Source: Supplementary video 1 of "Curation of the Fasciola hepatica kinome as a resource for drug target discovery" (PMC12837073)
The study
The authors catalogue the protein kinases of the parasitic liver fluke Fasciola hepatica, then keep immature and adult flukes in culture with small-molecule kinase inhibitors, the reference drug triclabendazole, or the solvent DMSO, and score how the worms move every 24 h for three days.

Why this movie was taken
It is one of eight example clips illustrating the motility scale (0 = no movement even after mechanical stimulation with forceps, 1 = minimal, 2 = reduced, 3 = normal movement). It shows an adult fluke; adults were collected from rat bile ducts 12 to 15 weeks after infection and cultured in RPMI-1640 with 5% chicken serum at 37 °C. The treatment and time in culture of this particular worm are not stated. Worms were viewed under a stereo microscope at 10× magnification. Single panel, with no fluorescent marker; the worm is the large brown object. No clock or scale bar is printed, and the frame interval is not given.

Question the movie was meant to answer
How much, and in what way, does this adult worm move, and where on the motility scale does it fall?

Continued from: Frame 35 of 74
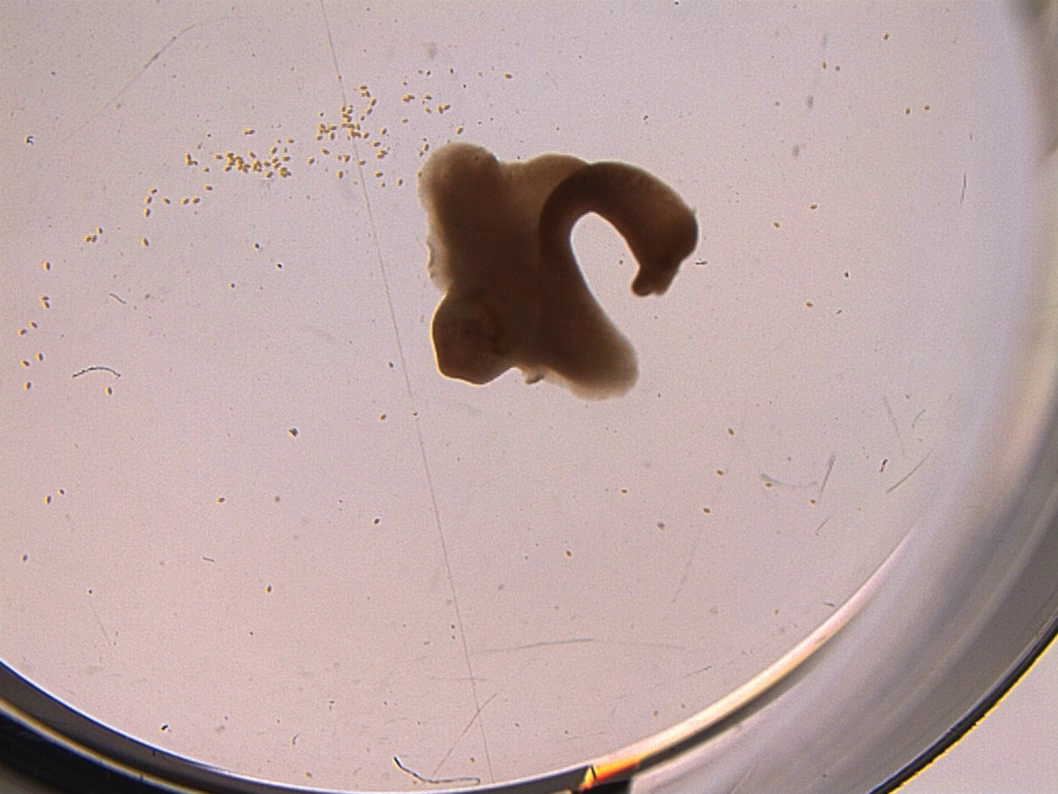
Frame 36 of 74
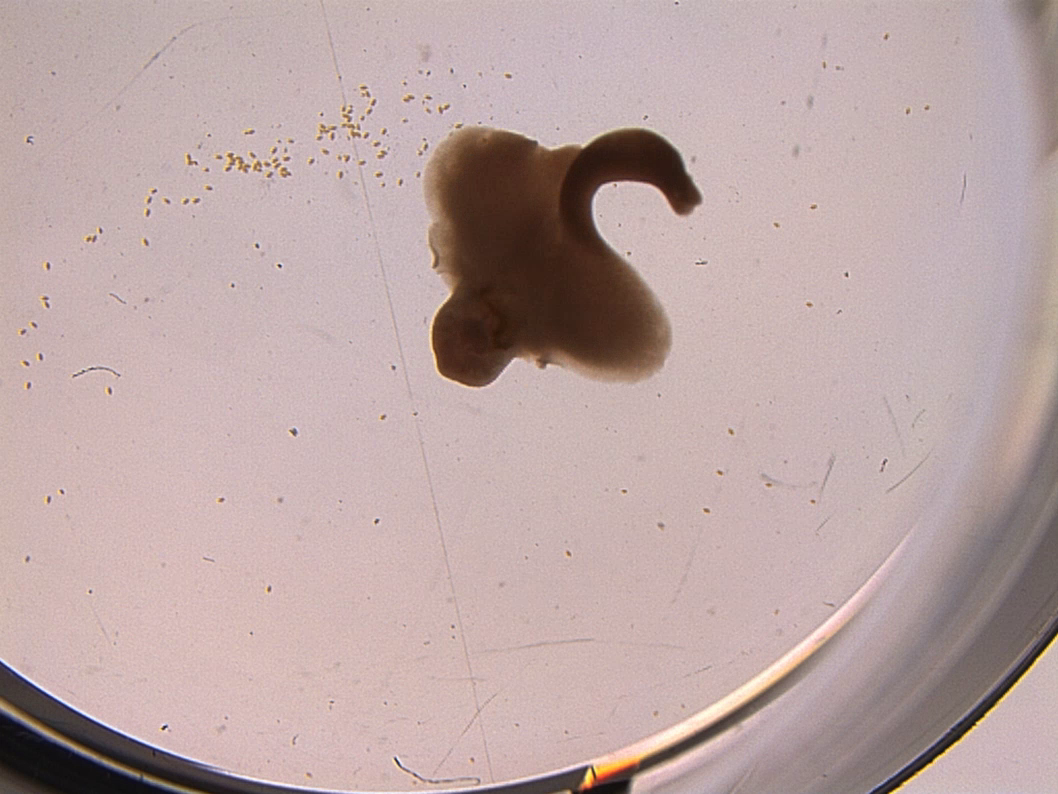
The fluke narrows its hind body while its forebody keeps spreading. The hook's swollen outer half slims to match the rest, leaving an almost uniform, dark tube with a small lobed tip. Its thin side margins have probably rolled inward, which would make the tube both narrower and darker, and circular or transverse muscle may tighten it further. The tube also opens outward, its tip swinging away from the far shoulder, probably as longitudinal muscle shortens along the outer curve and the inner side relaxes.

Both shoulders become broader and rounder at the same time, most clearly the far one, whose edge stays pale and thin. Parenchymal fluid and tissue squeezed from the tail may help fill them, but unfolding could enlarge them without any transfer.

The cephalic cone and its dark loops barely move, and a round, darker disc is now visible inside the bulb just in front of the loops, where the ventral sucker belongs. The forebody thus expands around a steady front end that this sucker may be holding. Opposite actions at the two ends, without visible prodding, again fit a score of 3.

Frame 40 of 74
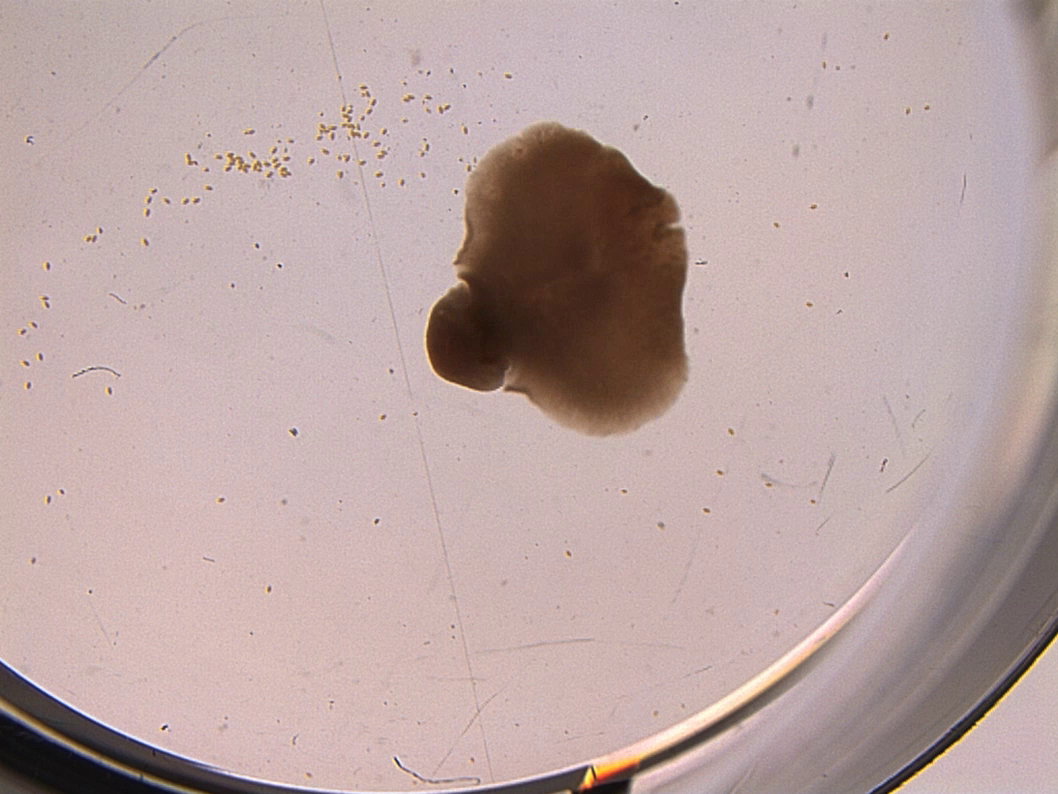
The fluke unrolls its hind body and draws it into the trunk, so the hook becomes part of a broad, nearly oval leaf. The tube first straightens as a thin, pale flange opens along its outer curve and its tip splits into two prongs, probably the rolled side margins. Inrolling therefore accounts for much of the tube's narrowness. The tail then shortens, and in the next step it merges with the trunk, leaving a small cleft and fine wrinkles in the rim. Longitudinal shortening would buckle the tegument this way.

The far shoulder swells outward throughout, and the body's widest level shifts a little further from the cone, while the egg-side shoulder pulls back and uncovers eggs. Unfolding enlarges the visible body, and dorsoventral muscle may flatten it further. The cephalic cone's outer edge hardly moves, but its base is overlapped, and the dark loops and the disc in front of them blur late on.

Complete reversal of the hook, with no visible prodding, supports a score of 3.

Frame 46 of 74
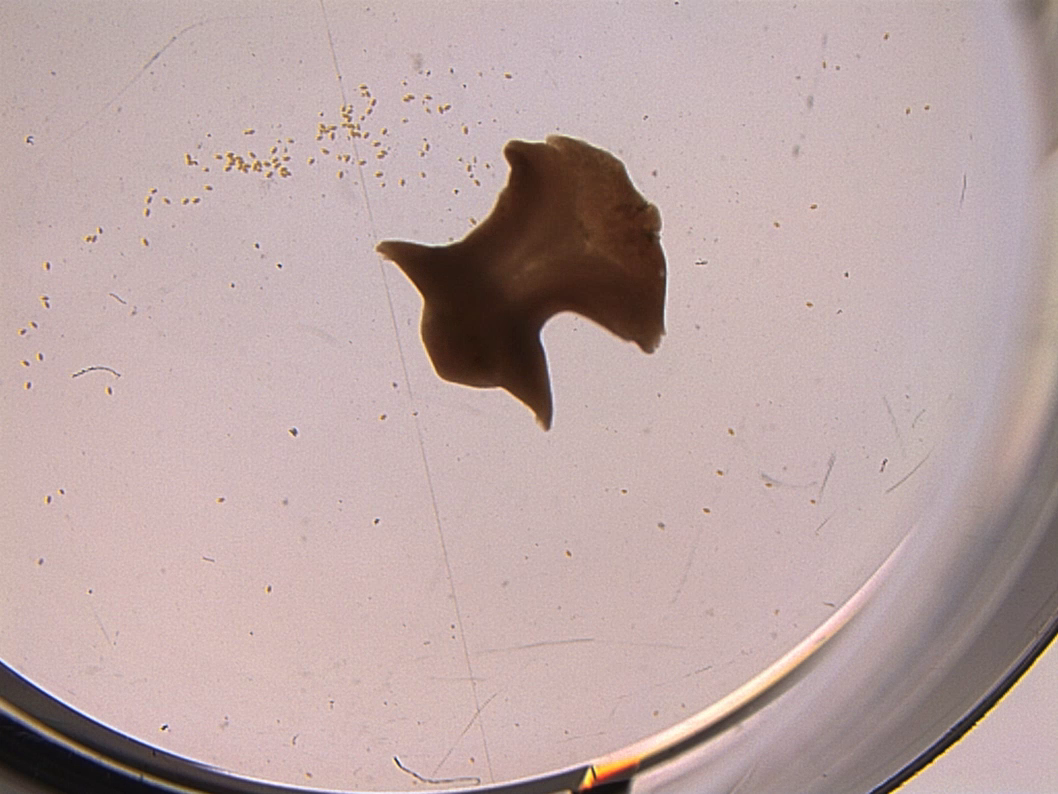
The fluke narrows its front end into horns while its hind body contracts into a compact fan. Little changes at first. Then a bay opens on the side away from the eggs and a small point emerges on each side of the cephalic bulb. These points lengthen steadily into horns while the sheet behind shrinks and darkens and a waist forms between the two.

The horns are most likely the front margins of the shoulders, rolled into spikes, though forward stretching could add length. The broad lobes just behind the cone can be followed without a break into the corners of the fan, so the body's widest part now lies nearer the tail. A wave of widening may therefore be running backward along the body as contraction follows behind it, although hind body sliding over the shoulders could give a similar outline. Smooth, dark concave edges suggest inrolled rims as well as transverse muscle tightening. Faint pale streaks converging on the waist could be tension folds.

The cone's outer edge barely moves, which again fits anchorage, and retreating margins uncover more eggs. The horned posture with a frilled fan resembles the earlier strong contraction, so the fluke can repeat a coordinated motor pattern after full relaxation. With no visible prodding, that supports a score of 3.

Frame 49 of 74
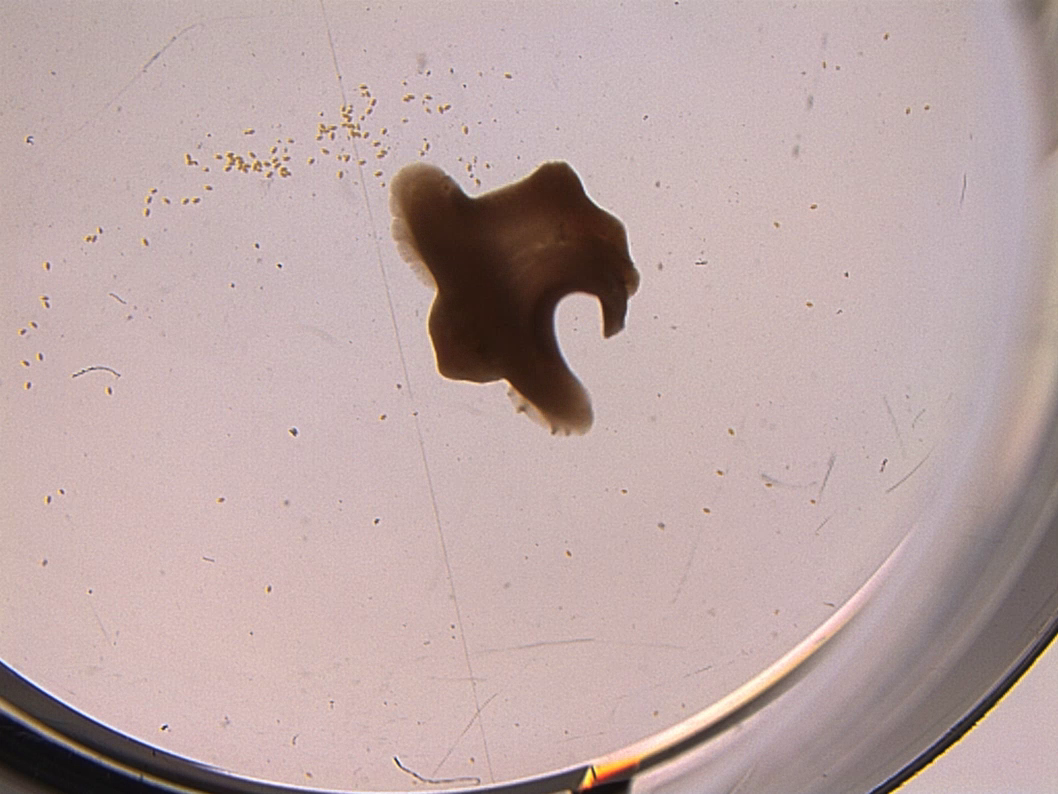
The fluke reopens its forebody while its hind body keeps contracting and bends into a hook. Both horns blunt and broaden steadily, the egg-side one first and furthest, as thin, pale, scalloped flanges emerge along their outer edges. This strongly supports reading them as shoulders with inrolled margins. Relaxing margin muscle probably lets them uncurl, while parenchymal fluid and tissue may help refill them.

Behind, the fan loses its pale, frilled rim, shrinks and darkens, and its corner facing the far shoulder narrows into a hook that curls forward. The waist widens on the egg side, so tissue may be moving forward from the shortening hind body, although inrolling of the fan would also reduce its area. Stronger longitudinal shortening along the inner side of the hook could bend it.

The cone's outer edge again barely moves. Shoulder opening with hind-body hooking resembles the sequence after the earlier horned posture, so the fluke may be repeating a motor cycle, unprompted by visible forceps. That supports a score of 3.

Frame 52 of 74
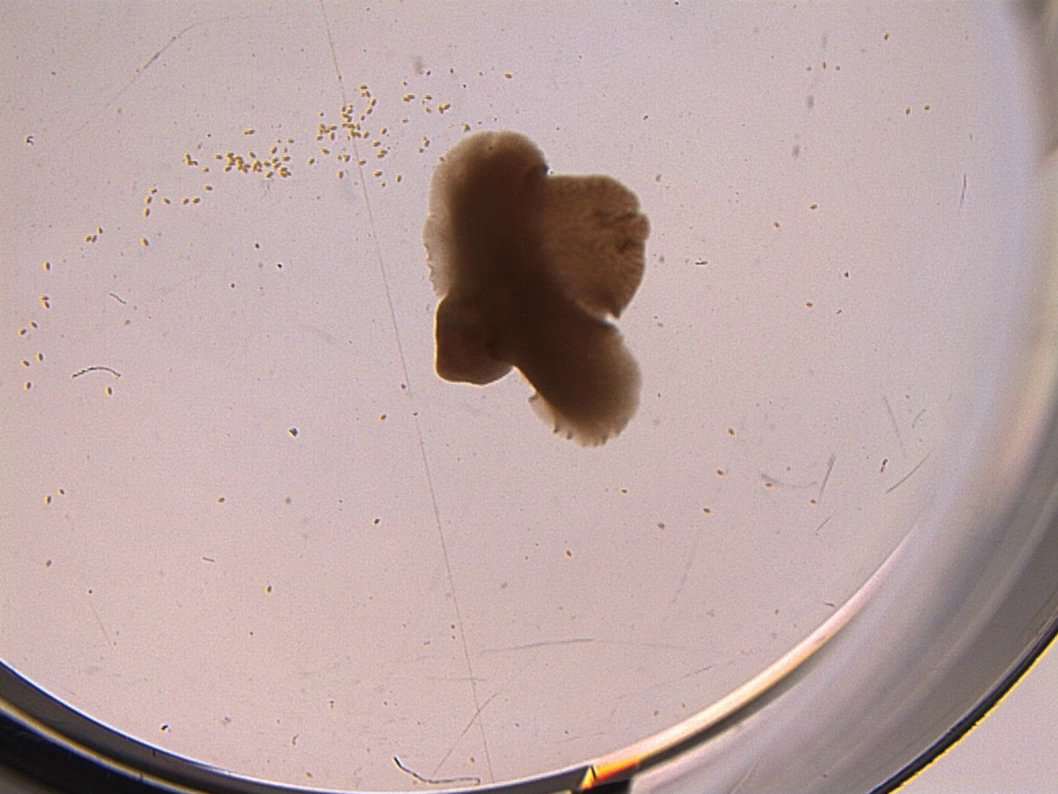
The fluke opens its hook by unrolling the hind body, while its shoulders spread into one thick band across the front. The shoulders broaden first. In the next, fastest step, the hind body lightens and its hook tip begins to merge with the sheet, leaving a rounded, finely wrinkled lobe with a scalloped rim. Muscle that held the margin rolled has probably relaxed, so tissue once stacked now lies thinner. The crumpled dark patches near the rim may be remaining folds, or gut and vitelline tissue.

The dark band between the shoulders ends abruptly against the hind body, so the spreading forebody probably overlaps it; the bay beside the far shoulder closes to a slit. The egg-side shoulder also swings rearward, covering nearby eggs.

The cone's outer edge barely moves. This time the hook opens without first narrowing into a tube, so the proposed motor cycle is variable rather than fixed. Such flexible movement without visible prodding still favours 3.

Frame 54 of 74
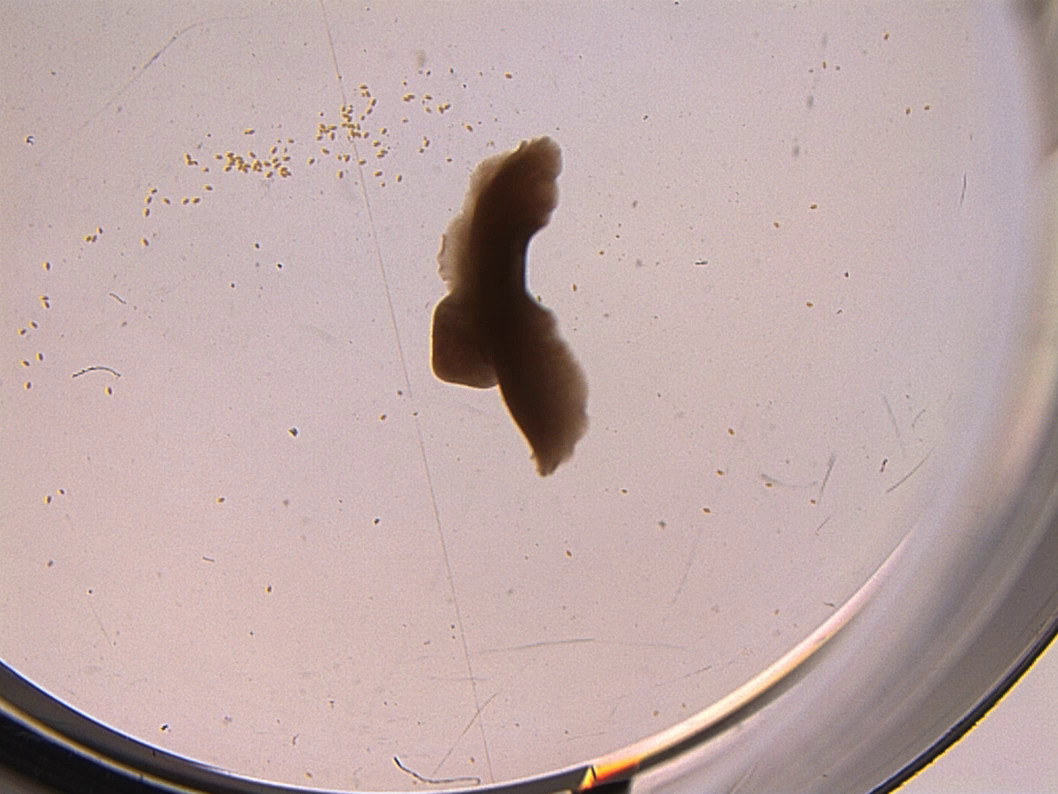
The fluke pulls its hind body in behind the shoulders until none of it shows as a separate lobe. The hind body first loses about half its visible width and gathers into pleats running toward its rim, which fits longitudinal muscle shortening and buckling the tegument. It then vanishes, leaving a smooth, dark, concave edge and a few uncovered eggs. Shortening alone is unlikely to hide so much tissue, so the hind body has probably also folded over or under the forebody, which would explain the darker midline.

The shoulders narrow together into a crescent. The far one lengthens into a point and swings toward the cone's side, its inner edge straight and dark as if inrolled, while the egg-side one bends rearward and keeps a thin, pale flange. Transverse muscle could narrow the band and push tissue toward its ends.

The cephalic cone squares off slightly but barely moves, again consistent with anchorage. This abrupt gathering, with no visible prodding, leaves no frilled fan this time, so the movements vary; 3 remains favoured.

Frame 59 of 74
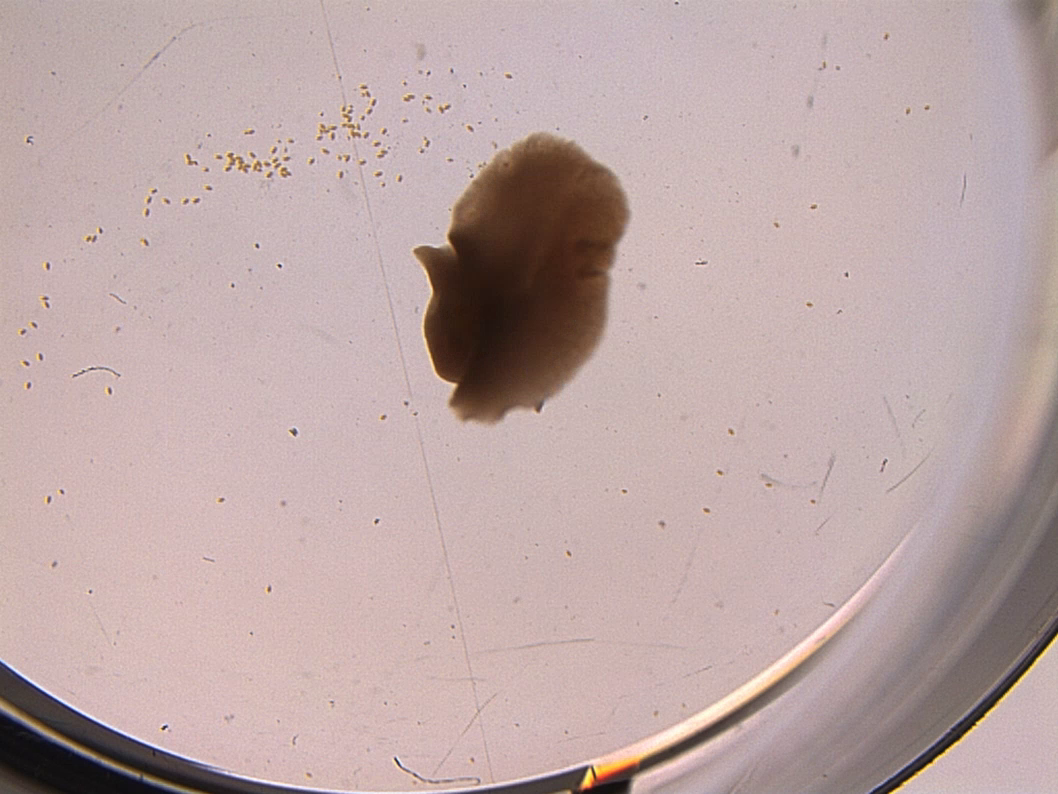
The fluke gradually rolls or tips its gathered body into a narrow blade, then abruptly lays it open as a broad, rounded sheet. While the blade thins and darkens, the pale flange along its front edge shrinks toward the egg side of the cephalic cone and then swells there into a separate lobe, and a smaller flap briefly shows on the other side. A new front margin is thus probably widening beside the cone, while the crescent formed from the spread shoulders is left behind it as the blade.

Transverse muscle shortening could roll the band inward, but a sheet tilted on edge would look just as narrow and dark. The opening, nearly all in the last step, almost doubles the visible body. It is probably unrolling or falling flat, aided by muscle relaxation, as tissue growth or fluid transfer alone could hardly widen it so fast. A cleft with short dark creases at the far rim probably marks the tail end, so hind body has reopened within this sheet. Meanwhile the front lobe on the egg side contracts into a pointed horn, opposite to the spreading behind it.

The cone's outer edge shifts little, again fitting anchorage. Large, regionally independent movement without visible prodding still favours 3.

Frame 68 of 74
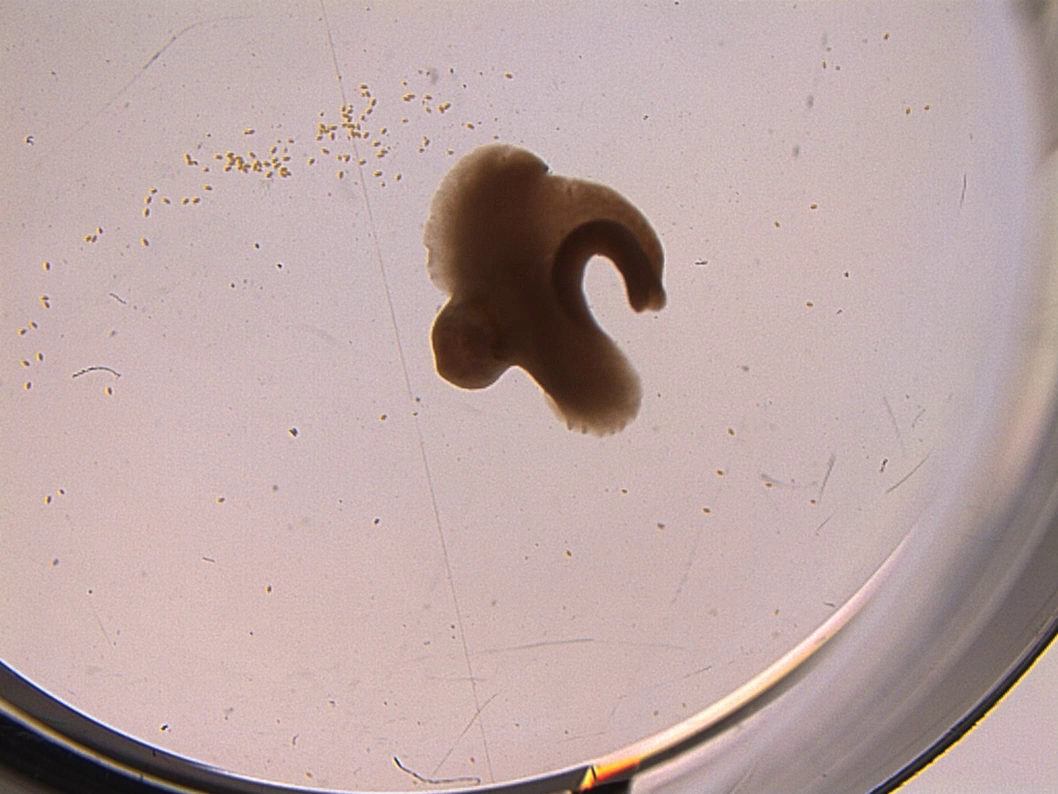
The fluke swings its hind body clear of the front end, then curls it into a hook while the forebody reopens. In the first step, the fastest, the broad sheet draws back, uncovers a second pointed horn on the far side of the cephalic cone, and begins to bend into an arched fan, so part of the sheet probably lay over that shoulder. The fan then narrows steadily. Its concave inner rim is smooth and dark, while a thinner, paler flange persists outside, so longitudinal shortening along the inner side probably bends it as that margin rolls in.

The egg-side shoulder broadens first and furthest, and the far one follows, changing from spike to scalloped lobe. Relaxing margin muscle would allow this, perhaps helped by parenchymal fluid displaced from behind. The cone rounds into a bulb that again shows the round disc of the presumed ventral sucker, with dark loops behind it fitting uterus, and its outer edge hardly shifts.

This is the third time shoulder opening and hind-body hooking have followed a horned posture. The horned postures centre on about frames 30, 46 and 62, so the pattern recurs roughly every 16 frames, although its details vary. With no visible prodding, 3 remains the best fit.

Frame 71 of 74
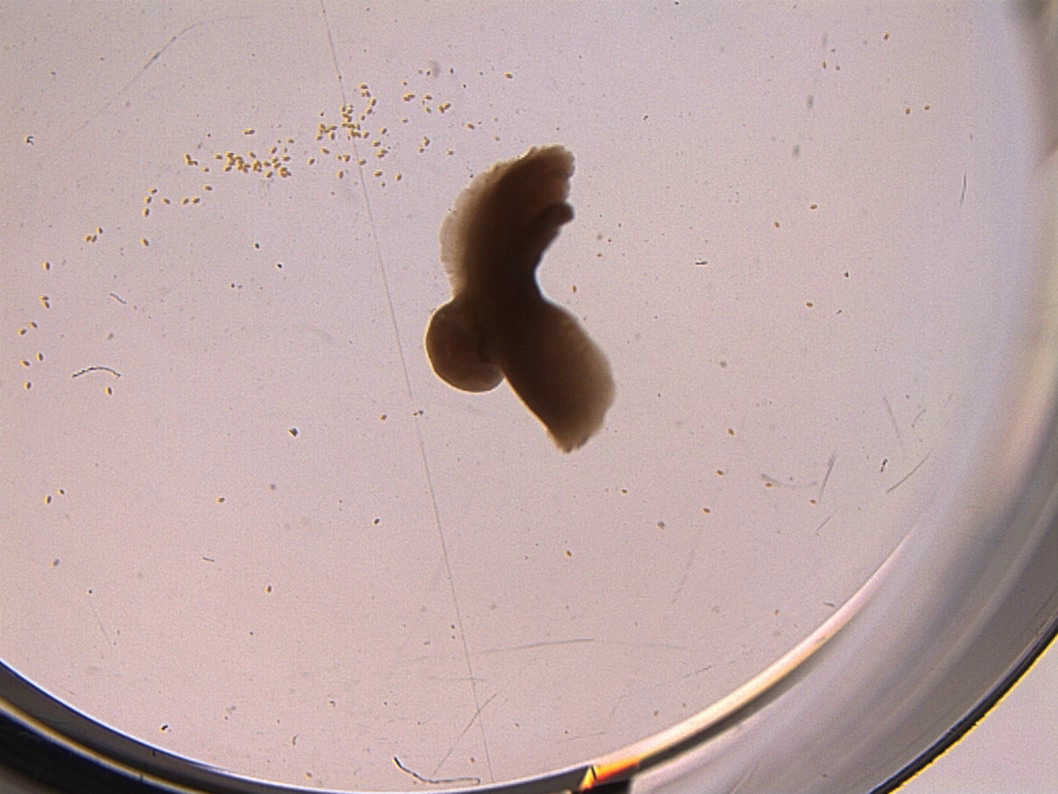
The fluke retracts its hooked hind body until only a small knob shows beside the egg-side shoulder. The hook first straightens and broadens at its tip, where two rolled margins become visible. It then shortens, and in the last, fastest step it withdraws almost completely, uncovering a few eggs. Longitudinal muscle shortening fits the early retraction. Folding over or under the egg-side shoulder probably adds to the last step, as the overlapping tissue is very dark there.

Both shoulders narrow into a bowed band with a waist, probably through transverse muscle and inrolling. The egg-side one keeps a thin, finely pleated rim, while the far one tapers to a blunt point. Both lobes stay continuous through the withdrawal, as they did when the body last gathered into a crescent, so such a band is built largely from the spread shoulders.

The cephalic cone stays round and nearly stationary, though midbody tissue now overlaps its base. This hook-then-withdraw sequence recurs without visible prodding, again favouring 3.

